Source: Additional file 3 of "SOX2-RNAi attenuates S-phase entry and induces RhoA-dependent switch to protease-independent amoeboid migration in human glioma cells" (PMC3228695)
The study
The authors use retroviral vectors carrying short hairpin RNAs to stably deplete the transcription factor SOX2 in the human glioma cell lines U343-MG and U373-MG. They then test what this does to proliferation, cell shape, adhesion, invasion and migration, using an shRNA against luciferase as control.

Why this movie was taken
It is part of the live imaging used to examine the shape and behaviour of SOX2-depleted cells. It follows a single U343-MG cell with SOX2 knockdown; no control cell is shown. According to the methods, cells were imaged five days after transduction with shSOX2 #2378, in chamber slides at 37°C and 5% CO2 on an inverted Leica microscope. Green is EGFP, expressed from the same vector and marking transduced cells; it is not a reporter of SOX2 or of any signal. Single panel. The printed clock, apparently hh:mm:ss, runs from 00:00:00 to about 01:50:09. The methods give one picture every 5 or 10 min, but the file has about 201 distinct frames, so the interval here is uncertain. No scale bar.

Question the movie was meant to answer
How do the shape, surface and position of a SOX2-depleted glioma cell behave over time?

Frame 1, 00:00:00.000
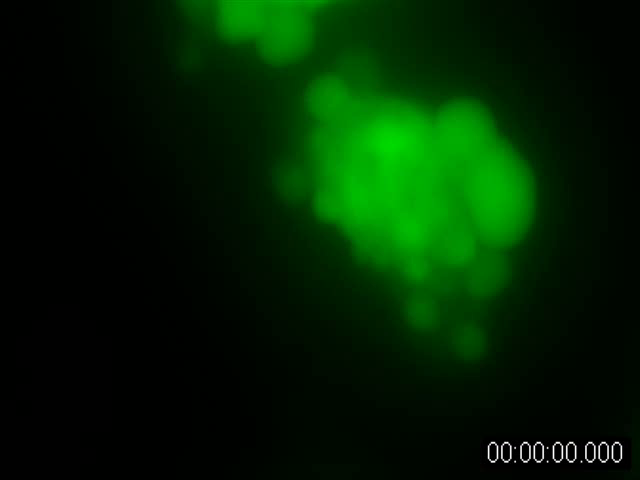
The subject is a human U343-MG glioma cell depleted of SOX2, a transcription factor associated with stem-like, proliferative states. Adherent glioma cells typically spread through integrin adhesions and actin-driven protrusions, while an actomyosin cortex anchored to the membrane holds cytoplasmic pressure in check. Where that cortex breaks or detaches, pressure pushes out a rounded bleb; in other cells, actin and myosin II then rebuild beneath it and pull it back within a minute or two. The movie can test whether this cell's surface cycles in that way, and whether the cell spreads or moves.

At the start the cell is compact, with lobes of several sizes crowding its surface and no flat lamella or long process resolved. EGFP fills the cell body and the lobes, so they contain cytoplasm, as blebs would; the dimmer knobs are probably thinner or out of focus. A second transduced cell, at the edge of the field, also looks lobed.

This suggests weak spreading and a contractile or poorly anchored cortex, but one frame cannot show whether the blebs are cycling. Dynamic blebbing, apoptosis and a rounded cell near division all remain possible, and without a control the shape cannot be attributed to SOX2 loss here.

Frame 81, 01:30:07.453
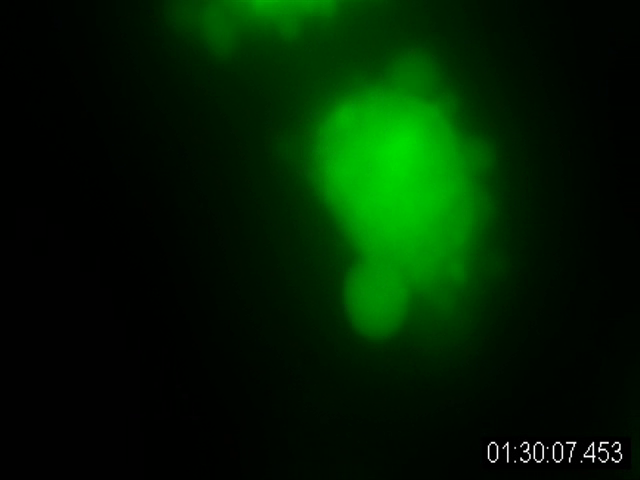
The cell keeps remodelling its surface while its body stays in place, which supports active blebbing over a fixed lobed shape. The large lobes on one flank are gone by 10 min. The tapered end blebs repeatedly: an elongated bleb at 20 min is gone by 40, a rounded one stands out at 60 min, is smaller at 70 and absent at 80, and by 90 min another has emerged nearby. Probably, cortical tension keeps pushing cytoplasm through weak or detached patches of cortex, and actin and myosin II then pull the membrane back. The clock readings are ten minutes apart, too coarse to time a single bleb. Faint EGFP spots lie beyond the tapered end at 60 and 70 min without a resolved link to the body; they could be attached but out-of-focus blebs or pinched-off cytoplasm.

The cell neither spreads, extends a lamella nor migrates, so the blebs do not produce net movement. It keeps its EGFP, so its membrane is probably intact. Ninety minutes without cleavage makes ordinary division less likely, but early apoptotic blebbing remains possible. The neighbouring cell's lobes change too.

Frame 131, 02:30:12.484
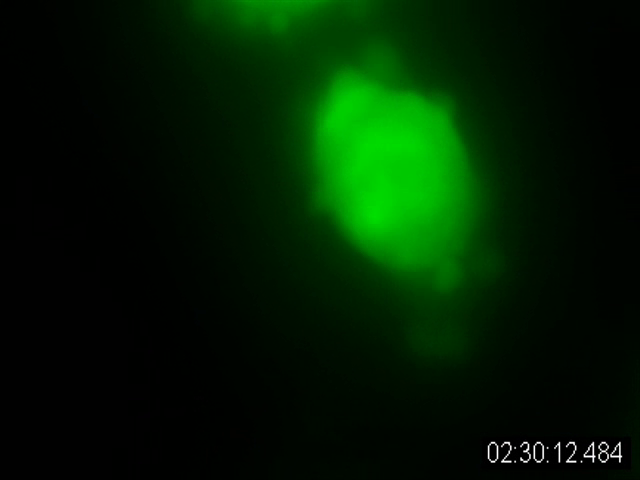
The cell keeps blebbing without settling on a front. The round bleb at its tapered end is gone by 100 min. Lobes then appear on the flank nearer the second cell, and later on the opposite flank. At 140 min a large spherical bleb stands out there while another fills the tapered end. Ten minutes later both are gone and the outline is smoother, with only small knobs left.

This turnover suggests that local cortical failures and repair continue around the cell, probably powered by myosin II tension and actin reassembly. In other cells, bleb-driven migration needs blebs biased to one side plus grip or friction. Here the sites change and the body stays put, with no lamella forming.

The cell body retains EGFP and shows no obvious break-up at 150 min, which makes rapid apoptotic disintegration less likely but does not exclude slow dying. A faint patch beyond the tapered end could be an out-of-focus bleb or shed cytoplasm, so some pinching off remains possible.

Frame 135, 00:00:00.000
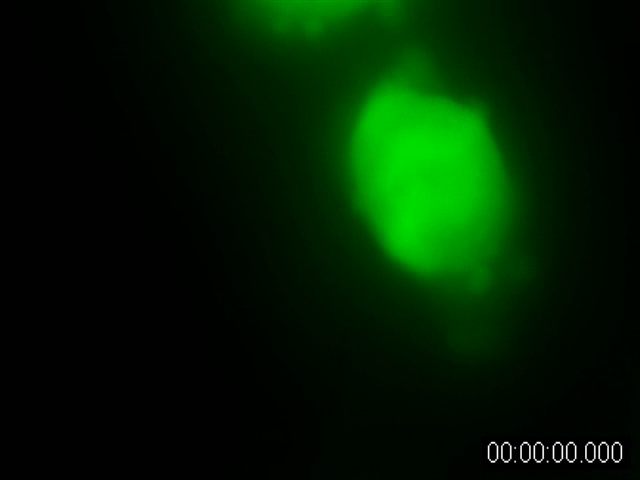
The clock has restarted, so this is a second recording of the same cell after an unknown pause, not a return to the starting state. The target cell, its neighbour and the faint patch beyond the tapered end are displaced together by nearly the same amount, which points to repositioning of the field. It is not evidence that the cell has begun to migrate.

Relative to its neighbour, the cell has hardly changed. It remains compact and EGFP-filled, and it still carries the small knob near the tapered end. The lobe facing the neighbour has flattened slightly and a small flank knob has faded, which fits modest retraction under a rebuilt cortex, although a focus change could contribute. That similarity suggests a short pause, probably minutes, during a relatively quiet phase of blebbing.

The faint patch keeps its place beside the cell, which favours an out-of-focus attached bleb or adherent material over freely drifting cytoplasm. Slow dying remains possible.

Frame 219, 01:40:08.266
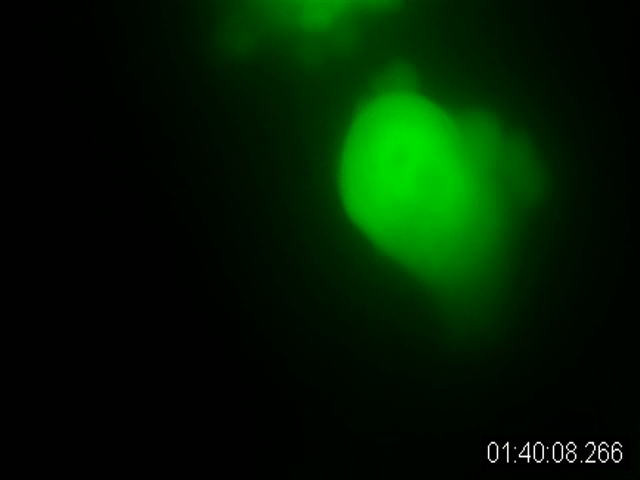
The cell is still blebbing after more than four hours of recording in total, so this is a sustained state of its cortex rather than a brief rounding episode. Large blebs stand out on the neighbour-facing flank and near the tapered end at 10 min and are gone by 30 min. A long one beside the tapered end at 50 min has disappeared by 60 min, when two round blebs occupy the opposite flank. The tapered end carries a bright round bleb at 70 min and a dimmer pair at 80. At 90 min one stands on the neighbour-facing flank instead, and by 100 min broad, dimmer lobes swell from the opposite flank. Probably myosin-driven pressure keeps finding new weak sites while actin repairs old ones, although the long bleb looked nearly separate and may have detached.

The faint extension beyond the tapered end changes shape, which makes inert adherent material less likely. The body shifts only slightly, without a lamella. A small dim spot, possibly a nucleolus that excludes EGFP, together with the intact body, argues against late apoptosis but not slow dying.

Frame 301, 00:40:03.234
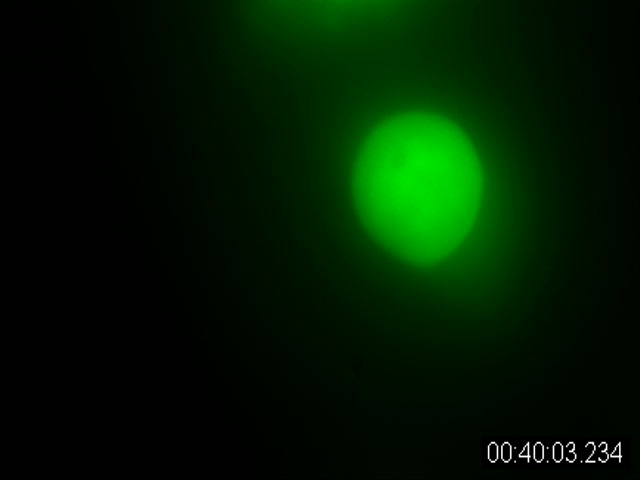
The cell is rounding into a smoother, more compact body, and large blebs are now sparse. The clock has restarted again, so this is a third recording. Late in the second, the blebs on both flanks are gone by 110 min and the faint extension stands out as a tapering tail with a knob at its tip. Its continuity with the body favours an attached process over shed cytoplasm. A small bleb appears near its base at 130 min and is gone by 140. The body's outline shrinks by roughly a tenth between 100 and 150 min.

In the new recording the tail fades to a haze by 40 min. Dim blebs still come and go at changing sites, on one flank at 20 min and at the neighbour-facing end at 30 min, each gone by the next reading. Probably the tail is being drawn in under cortical tension while the cortex fails less often. However, the neighbour blurs at the restart, so a shifted focal plane may hide the tail and blebs and exaggerate the later shrinkage. It does not readily explain the compaction that came before it.

Retained EGFP and the persistent dim spot argue against lysis, but mitotic rounding or slow apoptotic shrinkage remains possible.

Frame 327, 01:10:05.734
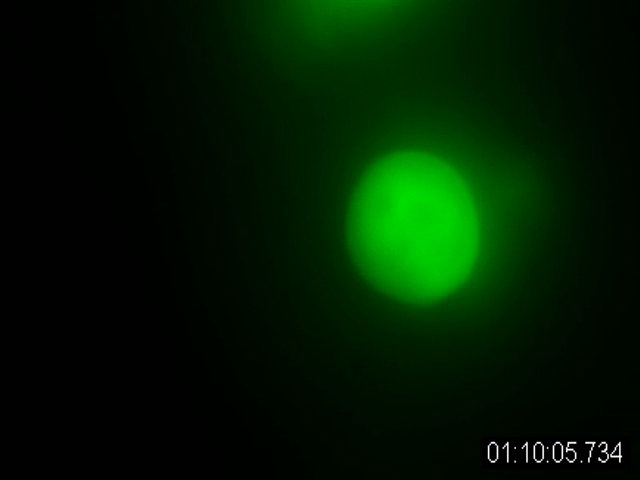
The cell rounds further but still blebs, so its cortex keeps the ability to fail and recover even in this quieter phase. The tapered end is drawn in by 50 min, leaving an almost smooth oval; at 60 min a large EGFP-filled bleb bulges from that end, and by 70 min it is gone. Probably actomyosin tension forced cytoplasm out at a recurrent weak spot and a rebuilt cortex pulled it back, though detachment between readings cannot be excluded.

The body shifts steadily away from the neighbour's side, by roughly a quarter of its length in 30 min. No lamella leads it and the bleb is transient, so field drift or passive sliding of a weakly attached cell is likelier than migration; the neighbour is too blurred to decide.

The dim spot persists. If it is a nucleolus, mitotic rounding becomes less likely, but slow dying remains open. Haze along one flank may be an out-of-focus bleb.

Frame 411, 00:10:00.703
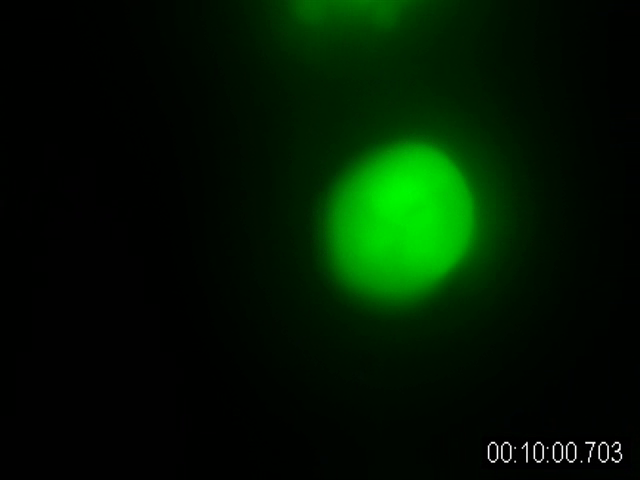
The cell has entered a long quiet phase: from 80 to 150 min it stays a smooth oval, with no discrete bleb at any reading, and the haze along its flank fades early. Probably a more continuous actin cortex, or lower myosin-driven pressure, now keeps cytoplasm from breaking through, though brief or out-of-plane blebs could be missed. The oval lengthens by 120 min, then becomes broader and tilts by 150 min, so the whole body still deforms or turns, as a weakly attached cell might.

The earlier shift away from the neighbour pauses until 100 min, resumes by about an eighth of the cell's length to 130 min and then largely reverses by 150, which weakens the case for directed migration; no lamella forms. The dim spot lasts to 150 min and no furrow appears, making mitotic rounding still less likely.

The clock then restarts for a fourth recording. Its first reading shows a faint, blurred bulge beside one flank that is gone ten minutes later, so blebbing has probably not stopped entirely. The neighbour's lobes look sharper while part of this cell's edge blurs, so a changed focal plane may explain the dim spot's loss. Retained EGFP argues against lysis, not slow dying.

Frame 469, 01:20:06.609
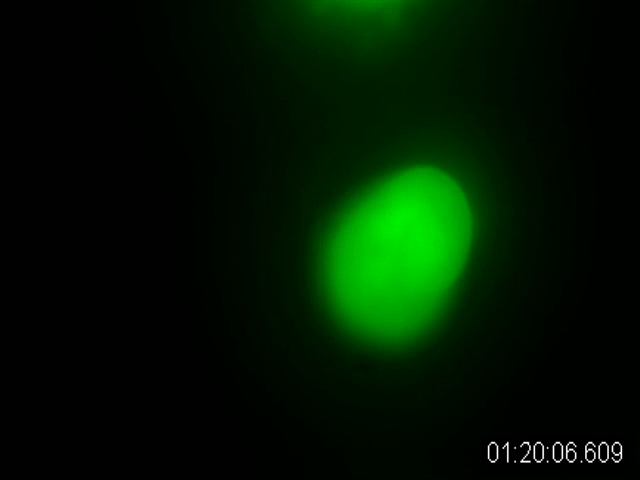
The cell stays in its quiet, bleb-free state but now changes shape as a whole. It is smooth and nearly round until 50 min. It becomes an oval at 60 min, shortens again at 70 and is longest at 80, so the lengthening comes in pulses rather than steadily. Between 10 and 80 min the end away from the neighbour advances by about a quarter of the cell's starting length while the near end follows by about 15%. No discrete bleb appears, so the cortex probably contains the cytoplasm while tension around it becomes uneven. A broad, slow bulge at the far end or a turning body could look similar.

The body's centre has moved about a fifth of its length away from the neighbour, partly through this lengthening. The neighbour's visible edge does not follow, which makes field drift alone less likely, although its own lobes are changing. Without a lamella or sustained direction, sliding remains likelier than migration.

One flank is slightly indented, but there is no paired furrow to suggest cleavage. Mean EGFP brightness rises and falls between readings while the body's total signal hardly changes, which fits changing focus or cell thickness rather than leakage; the intact outline also argues against lysis.

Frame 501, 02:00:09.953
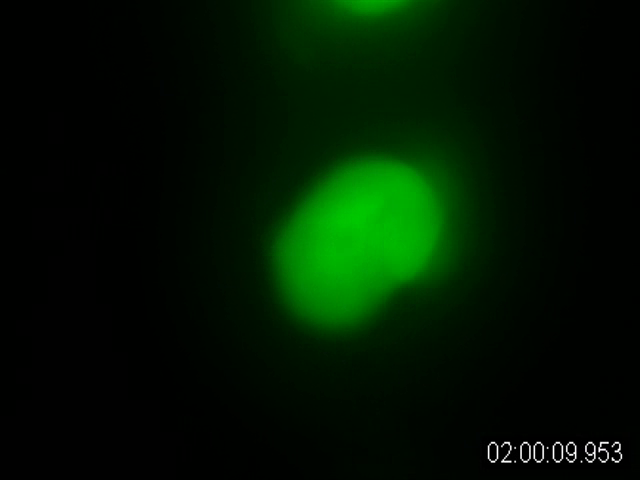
The cell's quiet phase ends as its smooth surface breaks into two broad lobes. It stays a narrow oval through 100 min; by 110 min it has lengthened, one flank has straightened and a haze has appeared at the end nearer the neighbour. By 120 min a deep notch cuts that flank, and a faint internal boundary continues from it. Probably a stretch of cortex has weakened and let cytoplasm swell into a broad lobe beside the notch, while tension still holds the notch in. The haze may be another, out-of-focus bleb.

A cleavage furrow could also begin on one side, but the opposite flank has no matching indentation. A folding or turning body remains possible.

Mean EGFP brightness drops by about a fifth between 100 and 110 min, but the outline grows by a similar fraction and the total signal falls only about 5%. The cell has therefore probably spread its cytoplasm over a larger, thinner area, with focus contributing, rather than lost EGFP. The body slides sideways by about a quarter of its length after 100 min without a lamella, again arguing against directed migration. The outline remains intact, with no sign of lysis.

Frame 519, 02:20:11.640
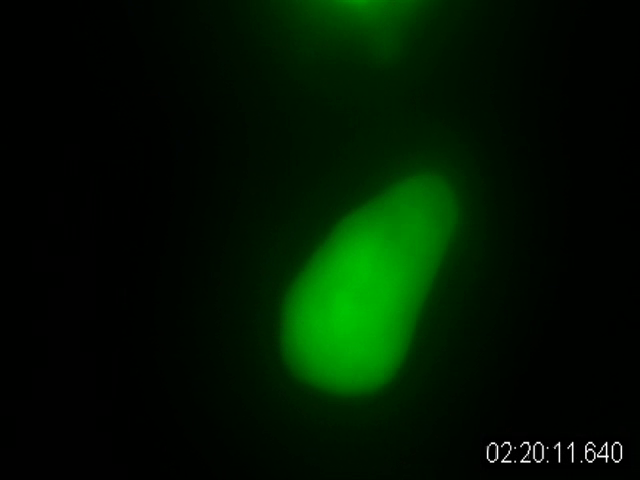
The cell resolves its notch without dividing and draws out into a pear shape. By 130 min the notch has opened into a shallow curve and a dimmer cap projects from the end nearer the neighbour; by 140 min that flank is nearly straight and the cap has merged into a tapered, dim end, opposite a broad, bright one. This argues against a cleavage furrow. It also suggests that the notch was partly a fold in a bending body rather than simply the edge of a bleb, as I proposed.

The cap is probably a thin, cytoplasm-filled bulge, and uneven cortical tension may then have narrowed that end and pushed cytoplasm toward the other. A turning body could look similar.

The broad end advances away from the neighbour, whose edge does not follow, so field drift cannot explain it. The tapered end mainly shifts sideways, so this is largely elongation. Some amoeboid cells move in such a shape, but two intervals without a lamella do not establish migration. The smooth outline and retained EGFP argue against lysis.

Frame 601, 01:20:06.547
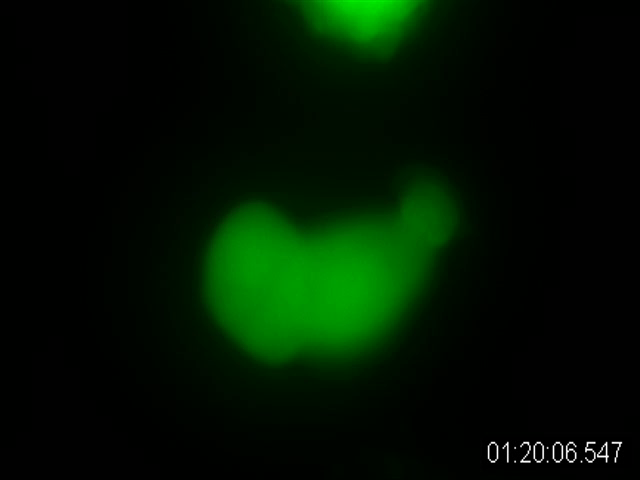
The cell resumes making lobes and now deforms at both ends. At 150 min of the fourth recording the broad end pulls back by about an eighth of the cell's length, so its earlier advance was not sustained. After the clock restarts for a fifth recording, a round knob caps the tapered end at every reading from 0 to 80 min, whereas earlier blebs came and went, and from 30 min a fainter cap lies beyond it. The knob could be a bleb that has failed to retract, a site that refills repeatedly between readings, or a fragment beginning to pinch off; its EGFP shows that it contains cytoplasm.

The opposite end is blunt at 30 to 40 min and flares by 60 min. By 80 min it has become a large transverse lobe set off by a waist. Probably uneven actomyosin tension is squeezing cytoplasm into a weaker far region. The waist indents both flanks, so a cleavage furrow needs reconsidering, although the preceding flare favours lobe formation.

The knobbed end holds its place while the far end swings sideways, suggesting a local attachment rather than migration. Small lobes also come and go on the neighbour. Mean EGFP falls by about a fifth as the outline broadens, so thinning may contribute; the body stays intact.

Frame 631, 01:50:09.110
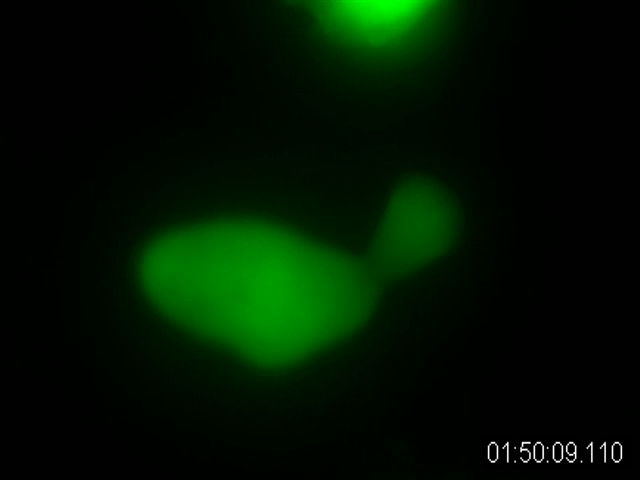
The cell redistributes cytoplasm along its length within ten-minute intervals while one end stays anchored. By 90 min the waist has vanished and the body is a blunt triangle, so the waist was not a cleavage furrow; the knob is then less than half as bright as the body. By 100 min the cell is a long, bent cylinder whose knobbed end has filled until its EGFP is nearly as bright as the body's. The knob was therefore probably a connected, refillable bulge, which weakens my suggestion of a fragment pinching off.

By 110 min that end is a dimmer bulb on a narrow neck that still contains EGFP. The main body has moved sideways, away from the bulb, by about a fifth of its length since 90 min, and its centre is no farther from the neighbour. Probably a band of cortical tension constricts the neck and drives cytoplasm into the far end. The bulb barely moves, so it may act as an adhesive tail; amoeboid displacement is now more plausible, but without tail release it is not established. Shedding the bulb remains possible.

After more than eleven recorded hours the cell is intact and still remodelling, making late apoptosis unlikely. Without a control, this behaviour cannot be attributed to SOX2 loss.

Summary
This transduced U343-MG cell stays rounded and poorly spread, and its surface is remodelled by what is probably actomyosin tension acting on a cortex that repeatedly fails and is repaired. EGFP fills both body and protrusions, so the protrusions contain cytoplasm. The clock restarts four times, giving five recordings totalling more than eleven hours, with unknown pauses between them.

In recordings one and two, blebs come and go between ten-minute readings at changing sites, the tapered end being a frequent one, and the outline shrinks by a third or more. In recording three the cell rounds up further. Dim blebs appear at 20 and 30 min and one large one at 60, gone by 70; a smooth oval follows from 80 to 150 min. In recording four a faint bulge shows only at the first reading; the cell then stays smooth, lengthens in pulses to 80 min, is notched at 120 and is pear-shaped by 140. In recording five a knob persists at one end and a waist forms at 80 min, then relaxes. By 110 min the body has moved sideways, away from a necked bulb that stays in place. No division or lysis is seen.

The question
Partly answered. The cell moves from many-lobed (first frame) through smooth and round (third recording, 70 min, and the quiet phase after) to notched (fourth, 120 min) and finally elongated with a necked bulb (fifth, 110 min). It never forms a visible lamella. Its body mostly stays local, with shifts of up to about a quarter of its length or slightly more that often reverse, until the late sideways move away from the bulb. Because the bulb has not been released, that move is elongation or possible amoeboid movement, not proven migration. Focus changes and pauses limit the measurement of size and displacement. With one cell and no control, the movie describes behaviour but cannot show that SOX2 loss causes it.

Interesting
1. Scattered blebs give way to a smooth surface and then whole-body deformation. The cortex may have become more continuous, with tension later becoming uneven. The sequence is fairly clear, but the cause is a guess. In a companion movie of other SOX2-depleted cells, blebs disappear after the ROCK inhibitor Y27632 is added, which supports contractility as the driver of blebbing there; yet this cell turns smooth without any stated inhibitor. Test with LifeAct and myosin II reporters, confocal stacks, and ROCK inhibition of the late, elongated stage.

2. The final bulb stays put while the body moves off, and its EGFP changes from under half the body's brightness at 90 min to nearly equal at 100 and about two thirds at 110. It may be an adhesive tail filled through a contractile neck. Confidence is moderate that it is connected and low that it is adhesive. Photobleach the bulb to test exchange, image paxillin or integrins, and film longer for retraction or shedding.

3. The neighbouring transduced cell also changes its lobes, and in another movie of the study several SOX2-depleted cells bleb while one turns from lobed to smooth and round and later bulges, so the behaviour is probably shared rather than peculiar to one cell. None of these movies shows a control. Compare many shSOX2, shLuciferase and untransduced cells, add an shRNA-resistant SOX2 rescue, and use a caspase reporter to separate sustained blebbing from slow dying.

